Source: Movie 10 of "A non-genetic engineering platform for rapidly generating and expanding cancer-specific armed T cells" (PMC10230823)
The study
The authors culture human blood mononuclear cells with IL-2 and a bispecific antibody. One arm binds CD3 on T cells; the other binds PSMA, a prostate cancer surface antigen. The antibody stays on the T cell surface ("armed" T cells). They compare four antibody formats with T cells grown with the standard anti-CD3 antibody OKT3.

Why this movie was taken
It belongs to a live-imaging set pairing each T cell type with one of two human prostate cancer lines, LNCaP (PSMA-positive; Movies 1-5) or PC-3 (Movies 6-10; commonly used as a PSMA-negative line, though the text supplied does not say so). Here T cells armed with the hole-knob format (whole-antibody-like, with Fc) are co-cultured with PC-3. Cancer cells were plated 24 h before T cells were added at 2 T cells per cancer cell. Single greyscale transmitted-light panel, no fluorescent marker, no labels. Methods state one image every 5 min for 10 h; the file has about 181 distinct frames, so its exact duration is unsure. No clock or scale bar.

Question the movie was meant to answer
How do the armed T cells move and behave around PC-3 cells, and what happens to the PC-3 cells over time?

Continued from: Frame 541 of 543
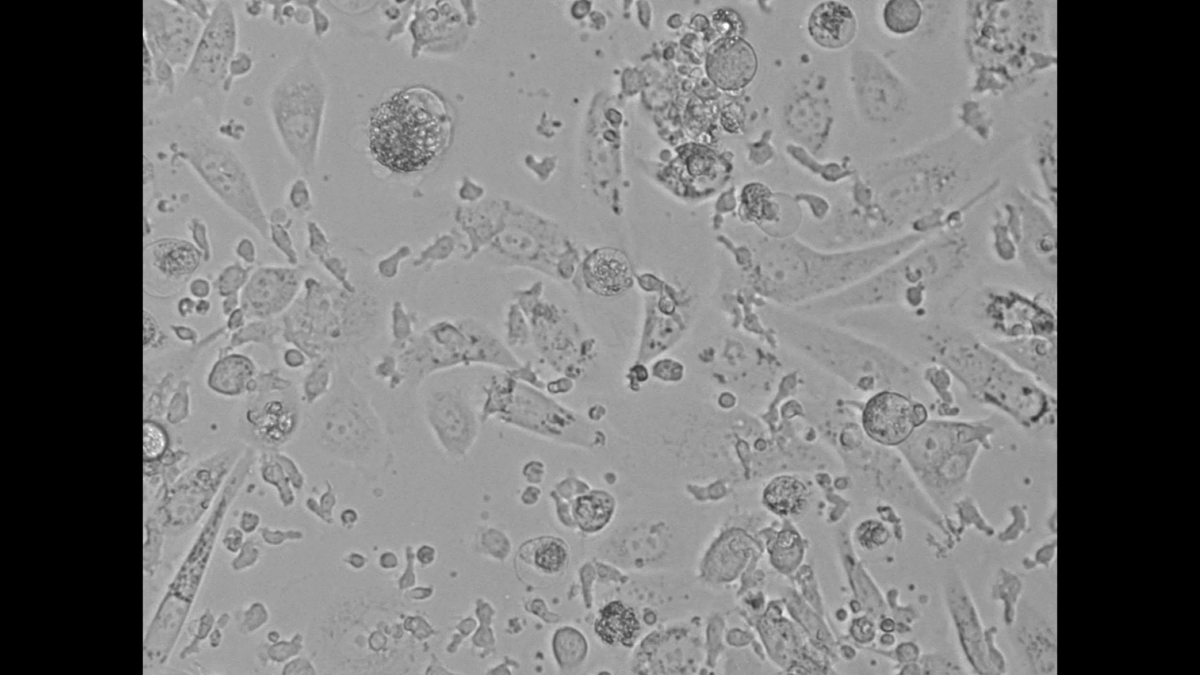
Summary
In this system, a bispecific antibody on T cell CD3 should trigger killing where its other arm finds PSMA. PC-3 lacks detectable PSMA by Western blot (PMC10706939) and serves as a PSMA-negative control in flow cytometry (PMC10644396), so a stable bridge is not expected. Times are frame numbers: there is no clock, and 181 images at 5 min would last about 15 h, not the stated 10 h. Divisions followed from rounding to cleavage took seven to nine images, 35–45 min at that interval, a plausible mitosis.

At frame 1 many PC-3 cells were round and many T cells compact. By frame 71 more T cells were elongated, crawling and regrouping, and they continued to the end. PC-3 cells spread, migrated and divided throughout, with clear divisions by frames 71, 139, 209, 227, 265, 293, 361 and 433. Many daughters blebbed or paled before flattening, which can mimic death. A long-tailed spindle at frame 313 had released its rear by 361, showing working adhesion turnover.

Damage stayed local. Loose ballooned corpses were visible by frame 139 and common from 265. T cell-crowded cells at the lower left became ragged at frames 397 and 433; the second had still not recovered by 469. At frame 541 many PC-3 cells remained spread.

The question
The movie answers this partly. It clearly shows armed T cells crawling, changing shape and making mostly brief contacts, with some lasting clusters (frames 71, 241, 541). It also shows that most PC-3 cells survive, move and divide despite contact (frames 265, 293, 433, 541).

It does not settle whether these T cells kill PC-3. The lower-left collapses (frames 397 and 433) are the best candidates, but crowding hides the contacts, and corpses drift away from where they died. By contrast, in Movie 5, with the same armed T cells on LNCaP, T cells swarm the cancer cells, which mostly round up and clump. Movies 7 and 9, other formats on PC-3, resemble this one. The unarmed films are not clean controls: the one labelled PC-3 (Movie 6) shows cells shaped like Movie 5's that collapse, while the one labelled LNCaP (Movie 1) shows cells like these that mostly survive, with ballooned corpses too. The labels may be exchanged, but that is a guess. Survival fits scarce PSMA, but this movie alone cannot show that PSMA is the reason.

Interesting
1. T cells gathered persistently on a few PC-3 cells, especially at the lower left (frames 265–433), while ignoring many neighbours. Those targets may be stressed, or display alloantigen, NK-receptor ligands or adhesion molecules. The clustering is clear; its cause is a guess. Calcium imaging in T cells, with blockade of HLA class I, NKG2D or LFA-1, would test it.

2. Some PC-3 cells lost anchorage while still sharp-edged, including one that left the field by frame 313 undivided. This could be mitotic detachment, early injury or release of viable cells. Detachment is fairly certain. At least one loose round cell at the left later re-spread as a spindle (frame 469), so some were viable. Collecting floating cells for annexin V, DNA content and replating, with and without T cells, would separate these.

3. Clear balloons surrounded compact granular remnants (frames 265, 361, 433, 541). This suggests terminal swelling, by secondary necrosis or another lytic pathway. I am fairly confident these cells are dead, but not of the route. A membrane-impermeant DNA dye, a caspase-3 reporter, and perforin or caspase inhibitors would distinguish them.

